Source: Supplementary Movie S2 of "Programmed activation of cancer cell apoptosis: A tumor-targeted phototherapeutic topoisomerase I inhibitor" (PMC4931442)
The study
The authors made PT-1, a compound joining biotin (meant to target cancer cells), a light-cleavable o-nitrobenzyl group and SN-38, a topoisomerase I inhibitor. It is designed to release SN-38 when lit. They test it in cultured cells and in mice.

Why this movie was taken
It is the irradiated member of a pair of 24 h live recordings; Movie S1 is the one without irradiation. The cells are A549 human lung carcinoma cells (written "A459" in the movie legend). The view is greyscale transmitted light with no fluorescent marker; the matching still figure is called phase contrast. Only part of the field was irradiated: the paper calls the left side the non-irradiated area, so the right side should be the irradiated one. In the matching figure, cells had 10 nM PT-1 for 30 min, then 405 nm laser light for 1 h; the movie's own dose is not stated. No clock or scale bar is visible; 289 frames over 24 h would be about 5 min apart (inferred). Whether filming began during or after irradiation is not stated.

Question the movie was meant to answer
How do the shape, movement and survival of the cells compare between the irradiated and non-irradiated areas over time?

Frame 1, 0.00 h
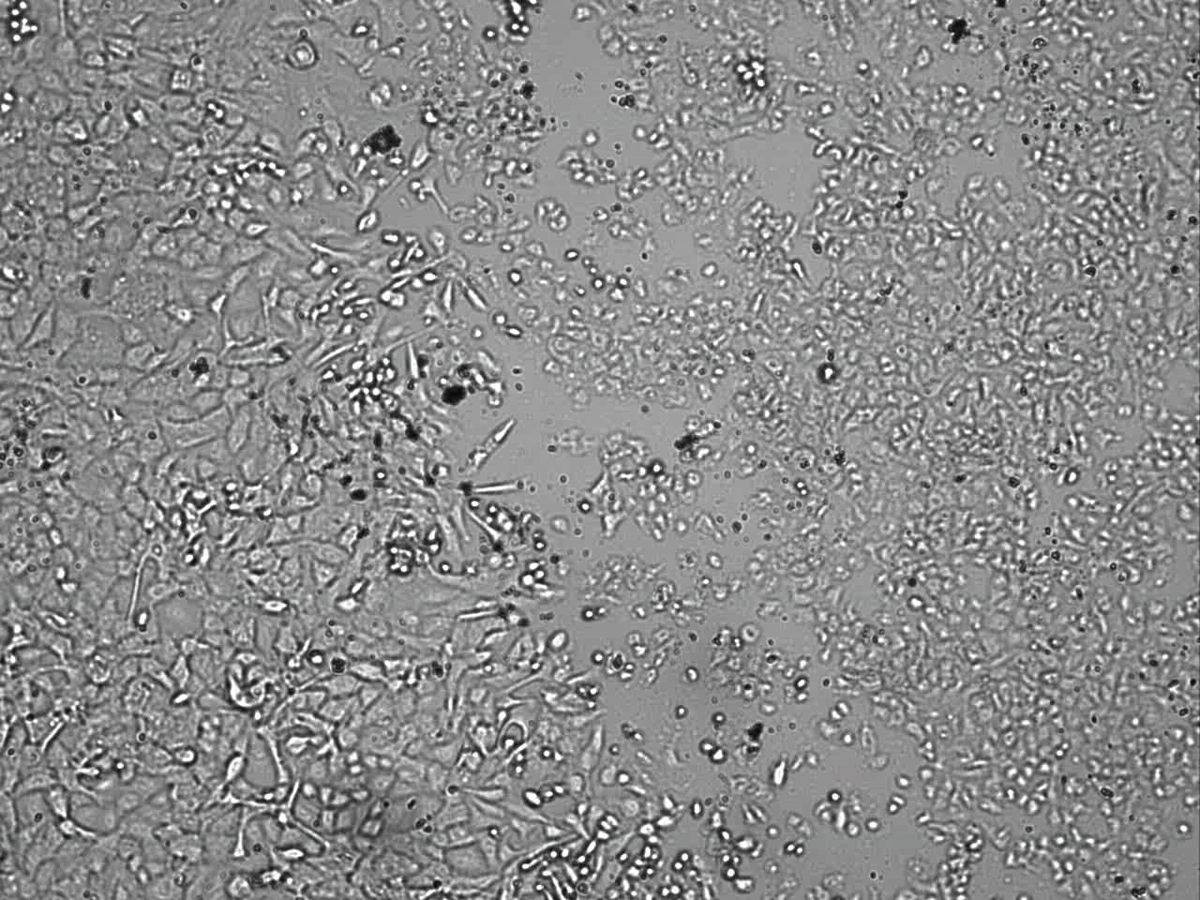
A549 cells are lung carcinoma epithelium: they normally flatten on integrin adhesions, pull against the substrate with actomyosin, crawl and divide into a sheet. PT-1 should enter them and stay largely inert until 405 nm light splits its nitrobenzyl linker and frees SN-38. SN-38 traps topoisomerase I on nicked DNA, and replication forks that hit these complexes turn them into double-strand breaks, so killing usually takes many hours and falls mainly on S-phase cells. Lighting only part of one dish tests whether death stays where the drug is released.

The two populations already differ. In the non-irradiated area the cells are broad, polygonal and in contact, with spindle-shaped cells reaching into the bare border, so their adhesion and cytoskeleton are working. Some rounded, bright cells sit among them; a still frame cannot say whether these are mitotic, loosely attached or dying. In the presumed irradiated area the cells are small, shrunken and separated by bare substrate, as if they have lost spreading and junctions. Injury therefore probably preceded this frame, and filming probably began after or late in irradiation. Such uniform collapse looks early for SN-38 alone if only an hour or so has passed; direct light damage or the nitroso by-product could contribute. Whether the shrunken cells are dead needs their later behaviour.

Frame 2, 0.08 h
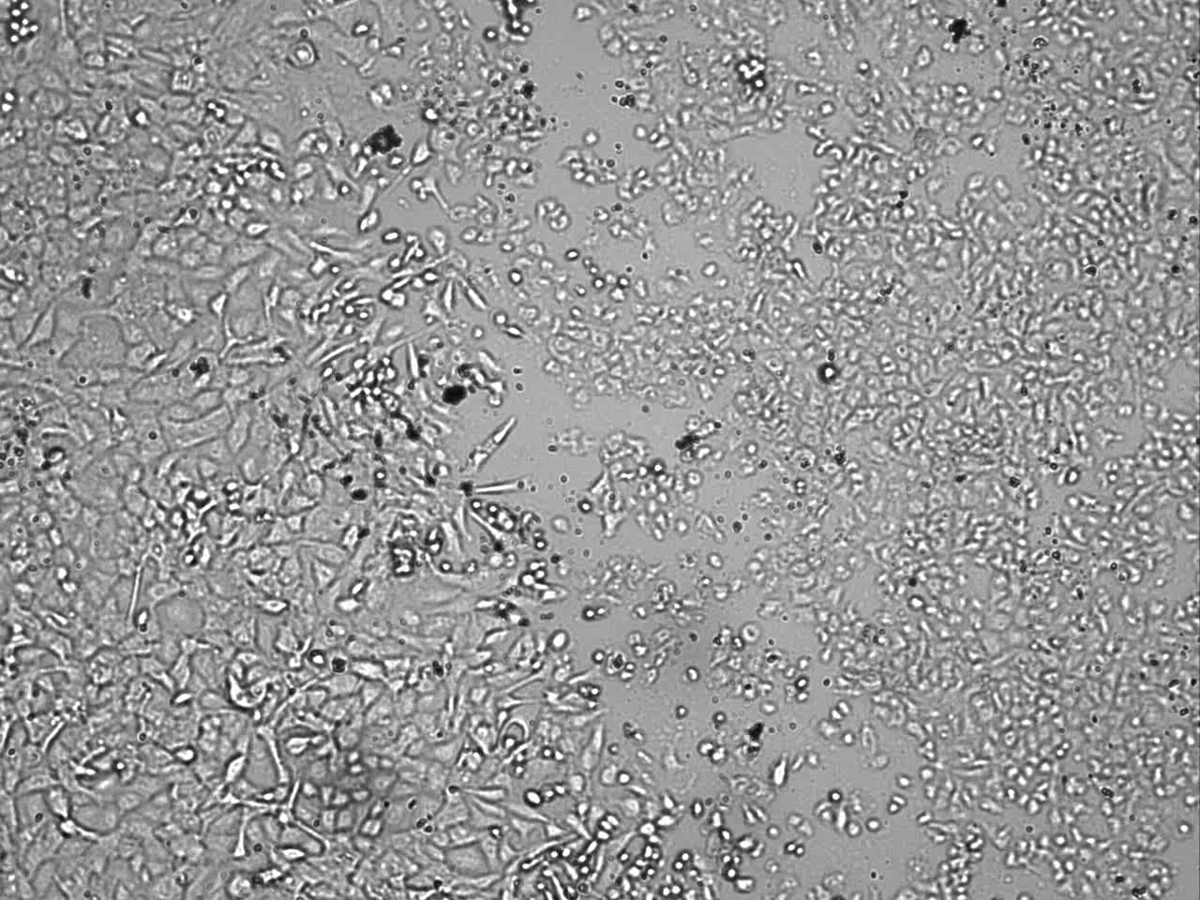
The non-irradiated cells are still remodelling their attachments, while the shrunken cells in the presumed irradiated area stay almost exactly as they were. At the edge of the living sheet, one thin, stretched cell lying beside dark debris becomes shorter and thicker as the end pointing back into the sheet draws in. Rear retraction of this kind, in which actomyosin pulls once adhesions let go, is fast enough for five minutes, though a cell rounding up or partly detaching could look similar. Most of its neighbours keep their spread shapes and contacts.

Across the bare gap, the small cells neither respread nor visibly collapse further. Five minutes is too short to call them dead, but their stillness fits an injury completed before filming. Freed SN-38 can trap topoisomerase I within minutes in other work, but that step is invisible here, and this interval cannot separate drug action from light damage.

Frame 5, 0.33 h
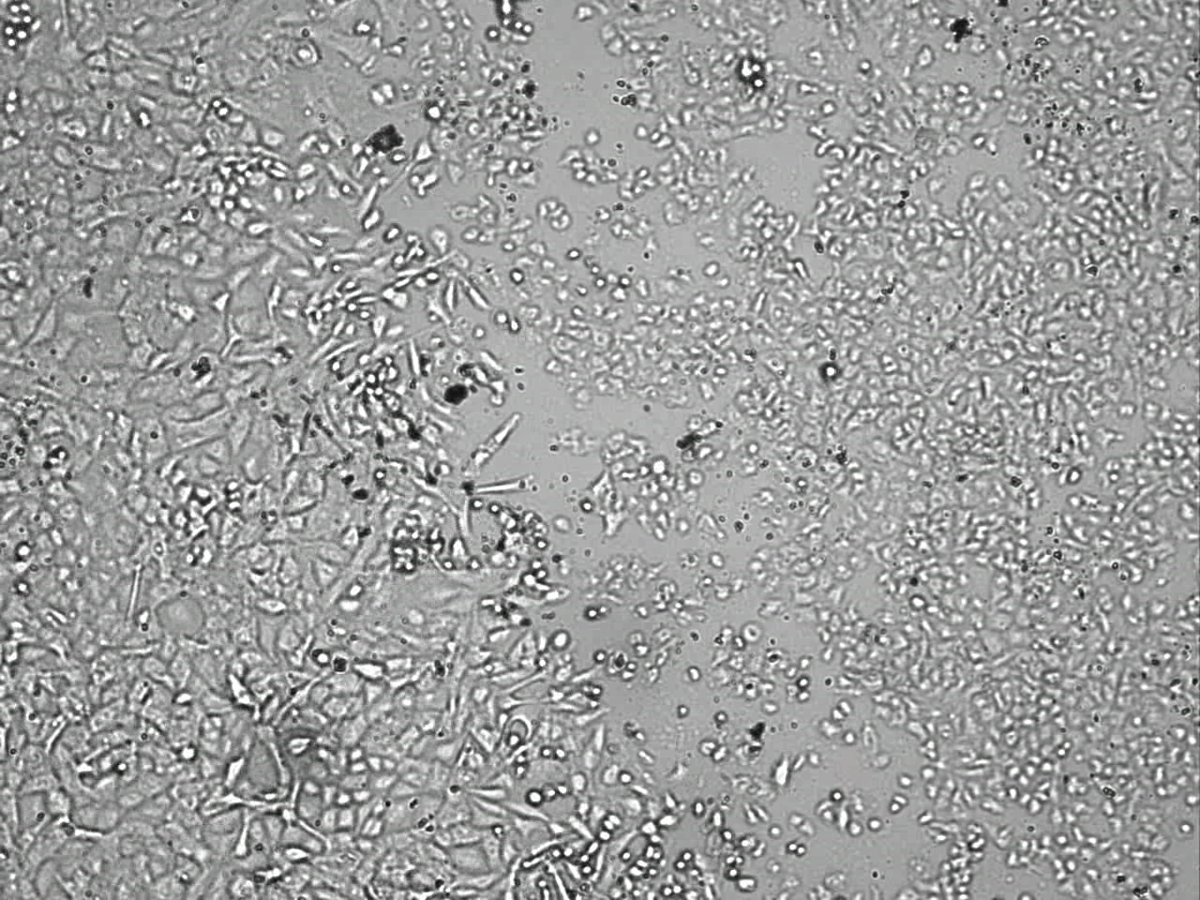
Cells at the edge of the non-irradiated sheet are still under tension and able to change shape quickly. A thin process stretched from near the dark debris toward a cluster of rounded cells holds until 0.25 h, then disappears within the last five minutes. A rough, granular body is already forming at its far end at 0.25 h, while the process still holds, and is larger once the process has gone. A taut cell whose adhesion at the debris end failed would be pulled in by actomyosin tension, but because the granularity comes first, cortical blebbing in a stressed or dying cell may have come before the release rather than resulted from it. One interval cannot separate these. The neighbouring cell below the debris narrows into a slender, curved form, and a broad triangular cell behind it draws up into a small wedge by 0.17 h, so remodelling here is not limited to collapse. Most of the sheet behind stays spread and in contact.

The shrunken cells of the presumed irradiated area keep their shapes and spacing, neither respreading nor crawling. About 20 minutes of stillness strengthens the case for injury before filming, but does not prove death or identify SN-38 as its cause.

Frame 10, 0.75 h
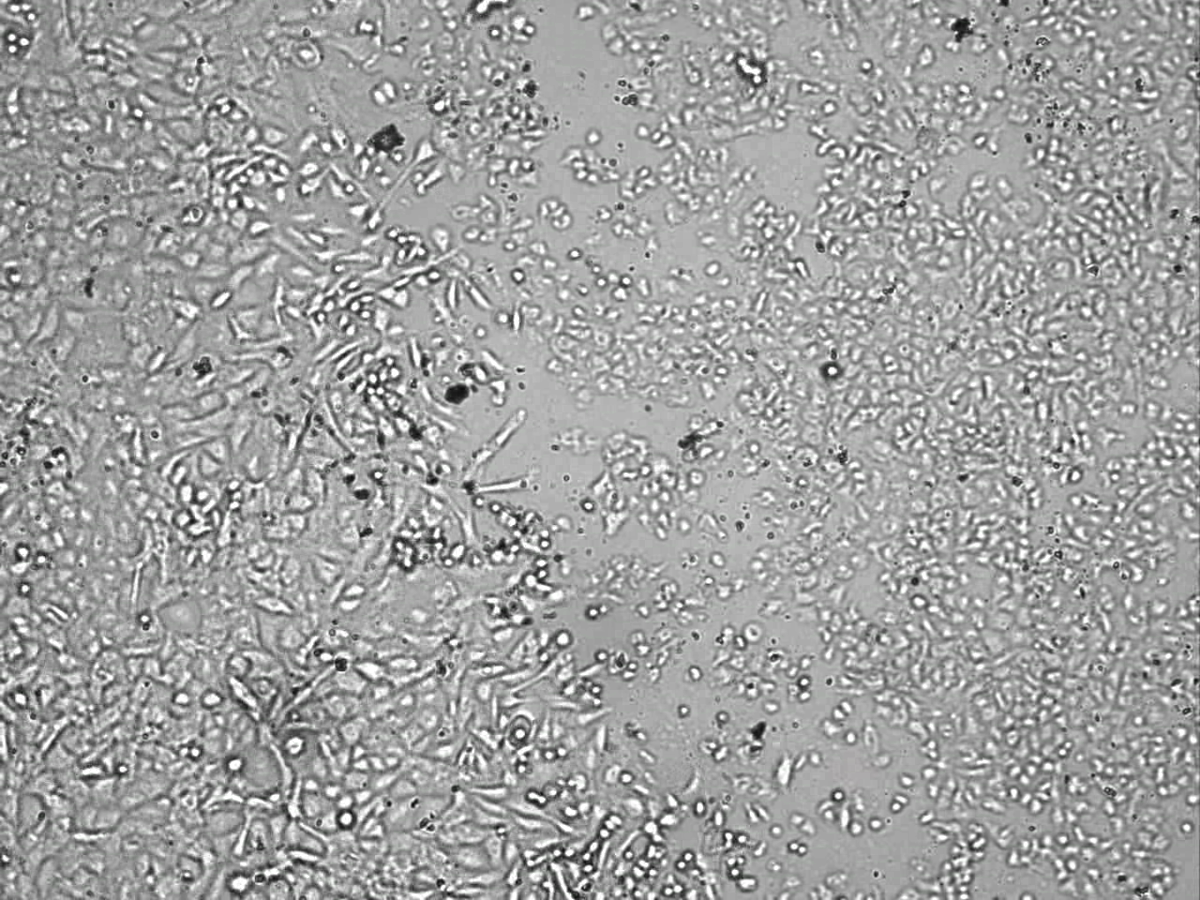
Several cells within the non-irradiated sheet give up their spread shape and round up, one after another. Around the star-shaped group of stretched cells, one cell is already a bright sphere by 0.50 h, an elongated neighbour becomes round by about 0.58 h, and a tapered cell beside them follows by 0.67-0.75 h. Rounding within 10-20 minutes fits mitotic entry, when epithelial cells dismantle focal adhesions and stiffen the actomyosin cortex under osmotic pressure. Loss of adhesion or early death would look similar, so daughters, respreading or blebbing must decide. Such rounding is local, as most of the sheet remains spread.

At the upper sheet edge, a cell draws out a long, thin process while its body stays compact, probably because its ends remain anchored as it or its neighbours move.

The shrunken cells in the presumed irradiated area still hold their shapes and positions. They share the same dish and medium, so the stillness is not a general culture failure, though its cause remains open.

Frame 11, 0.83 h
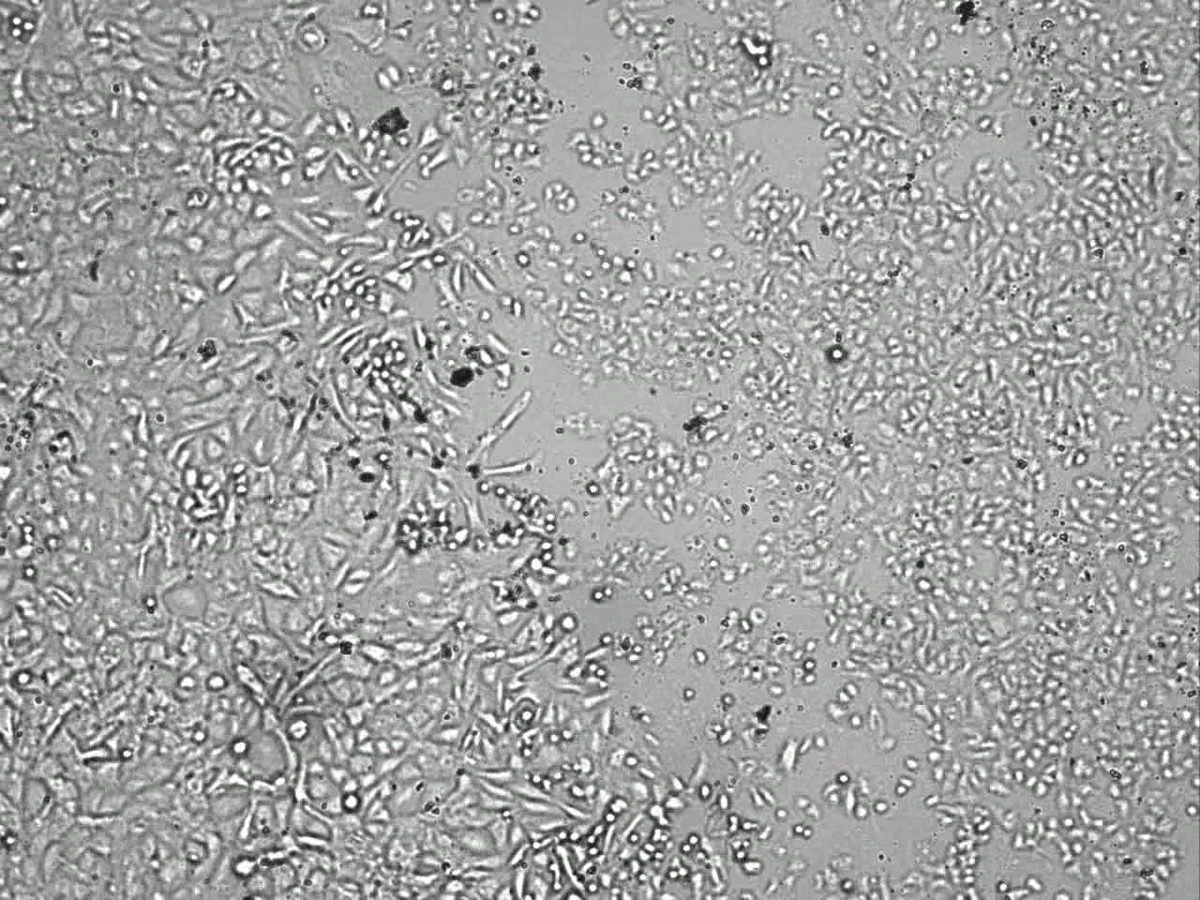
The cells largely hold their state over these five minutes. Both populations and the debris shift together by about the same amount, so this is movement of the field, not migration. In the non-irradiated sheet, the recently rounded cells beside the star-shaped group remain compact, bright spheres, with no clear cleavage furrow, respreading or blebbing. That neither confirms nor excludes mitosis: cultured epithelial cells typically stay round for roughly half an hour to an hour while they align and separate chromosomes, so daughters need not have appeared yet.

The two elongated cells anchored at the dark debris keep nearly the same length and angle, so adhesion there still balances contractile tension after the earlier release nearby.

In the presumed irradiated area, the shrunken cells keep their spacing relative to one another, with no respreading or independent crawling. This extends their stillness to about 50 minutes but adds no evidence on whether SN-38 or light damage caused it.

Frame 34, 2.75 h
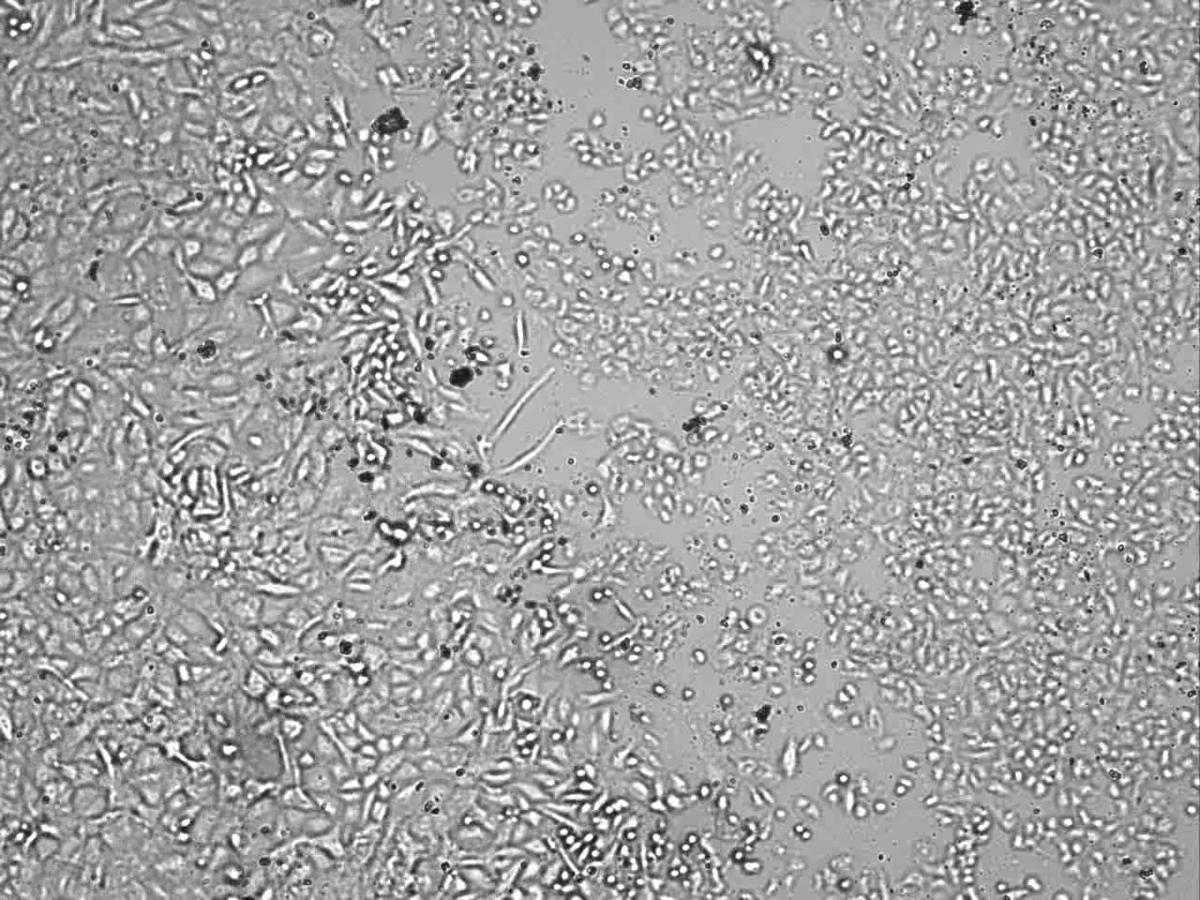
The non-irradiated sheet keeps rearranging and starts to push its edge outward. The two cells anchored at the dark debris lengthen into the bare gap, the lower one swinging from nearly level to a slanted, curved course, and another slender cell now stands free above them. This fits actin-driven protrusion at a free edge, where neighbours no longer inhibit it. Behind them, the star-shaped group loses its upper arms by about 1.8 h but keeps its long lower processes through 2.75 h, so its anchorage fails on one side only. A cluster of rounded cells packs into a tight clump, probably through contraction and cell-cell adhesion.

The rounded cells do not share one fate. One below the star looks double at 1.17 h and has lost its bright round form by 1.50 h, as expected for division and respreading, though I cannot trace daughters. Another, beside the star, is a sphere from about 0.67 h, turns lobed at 1.17 h, has two bodies joined at a waist at 1.3-1.7 h and is one compact, irregular body again from about 1.8 h. A cleavage that regressed, overlapping daughters or blebbing in a dying cell could each give this.

The pattern of shrunken cells in the presumed irradiated area at 2.75 h still matches that at 1.08 h almost exactly (correlation about 0.97, against about 0.2 in the living sheet). That strengthens the case for lost motility; the drug's role remains unproven.

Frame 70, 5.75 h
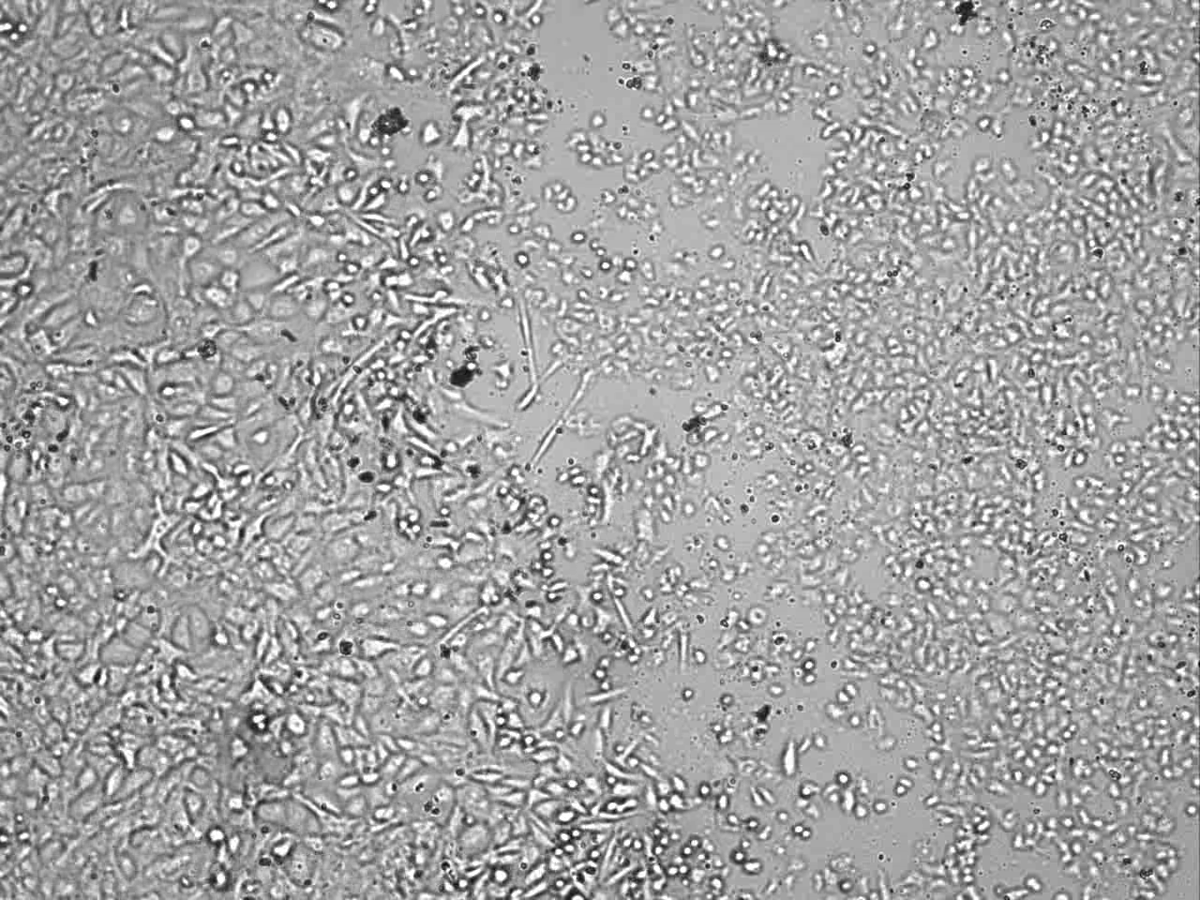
The non-irradiated cells have turned edge remodelling into migration. The two slender cells by the dark debris leave that anchorage and move whole into the bare gap, the lower one steepening by about 4.25 h and the upper one shortening into a compact spindle by 5.75 h. The slender cell above them lengthens until its tip meets the upper one. Front protrusion paired with rear release would produce this, as at wound edges in other epithelia. A pale, flat extension also spreads beneath the debris from about 4.25 h, probably an actin-driven lamella.

Behind them, the tight clump opens from about 3.75 h and elongated cells align around it, but a core of four or five small rounded bodies is still together at 5.75 h. Its packing was therefore only partly reversible, and the remaining bodies could be cells that have lost adhesion or died. If these cells carry PT-1, it has not visibly impaired the motility of their neighbours, though SN-38-type killing could still be hours away.

Most shrunken cells in the presumed irradiated area keep their positions for another three hours. One exception shows that rounding there is not always death: a lone sphere that has stayed round beside a dark grain since the start enlarges at about 5.1 h and flattens onto the substrate by 5.4-5.75 h, so it was alive while rounded.

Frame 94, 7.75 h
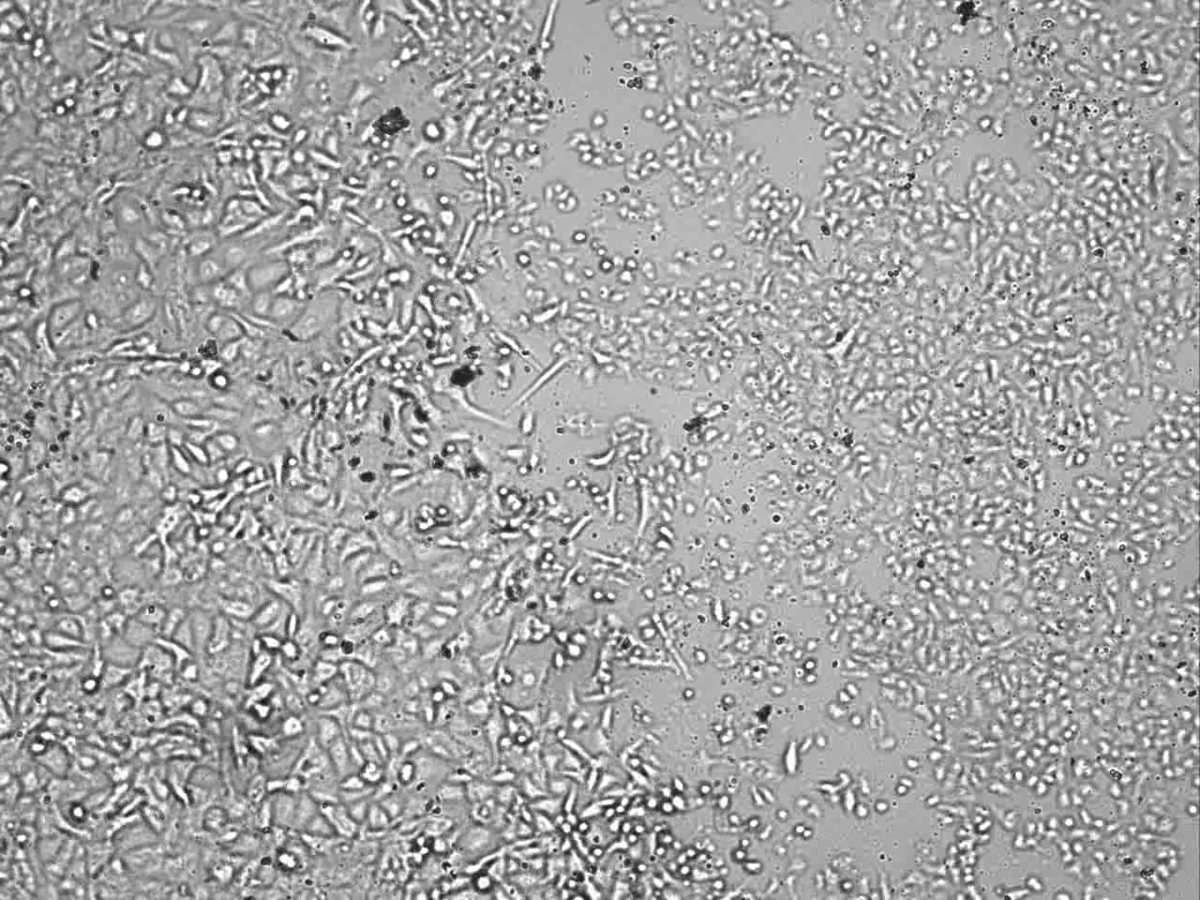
A cell divides alone at the far margin of the gap, next to the shrunken cells, while the sheet's leading cells advance unsteadily. The cell is pale and flat at 6.17 h, a bright sphere by 6.33 h, two touching bodies from 6.75 h and two elongated cells by 7.42-7.75 h. Rounding, cleavage and respreading follow at the pace of an undelayed mitosis, with about 25 minutes from rounding to cleavage. It may be an immigrant or a survivor of the irradiated area, since its earlier path is not clear.

Of the slender cells in the gap, the long upright one has contracted to a short rod by 6.42 h and later leans over, and the lower of the two that left the debris is lost by 7.42 h, so one long slender cell and one shorter one remain. Nearby, a pale cell spreads into a triangle by 7.08-7.42 h and is compact by 7.75 h, as expected if actin-driven protrusion gives way to retraction when adhesions fail to mature. The flat extension below the debris narrows into a tapered process, and another slender cell enters the gap at the upper margin by 7.42 h.

Deeper among the shrunken cells, the one that respread now reaches out two arms, so it can protrude. Most others hold position. Injury there is patchy, and the non-irradiated sheet shows no general collapse.

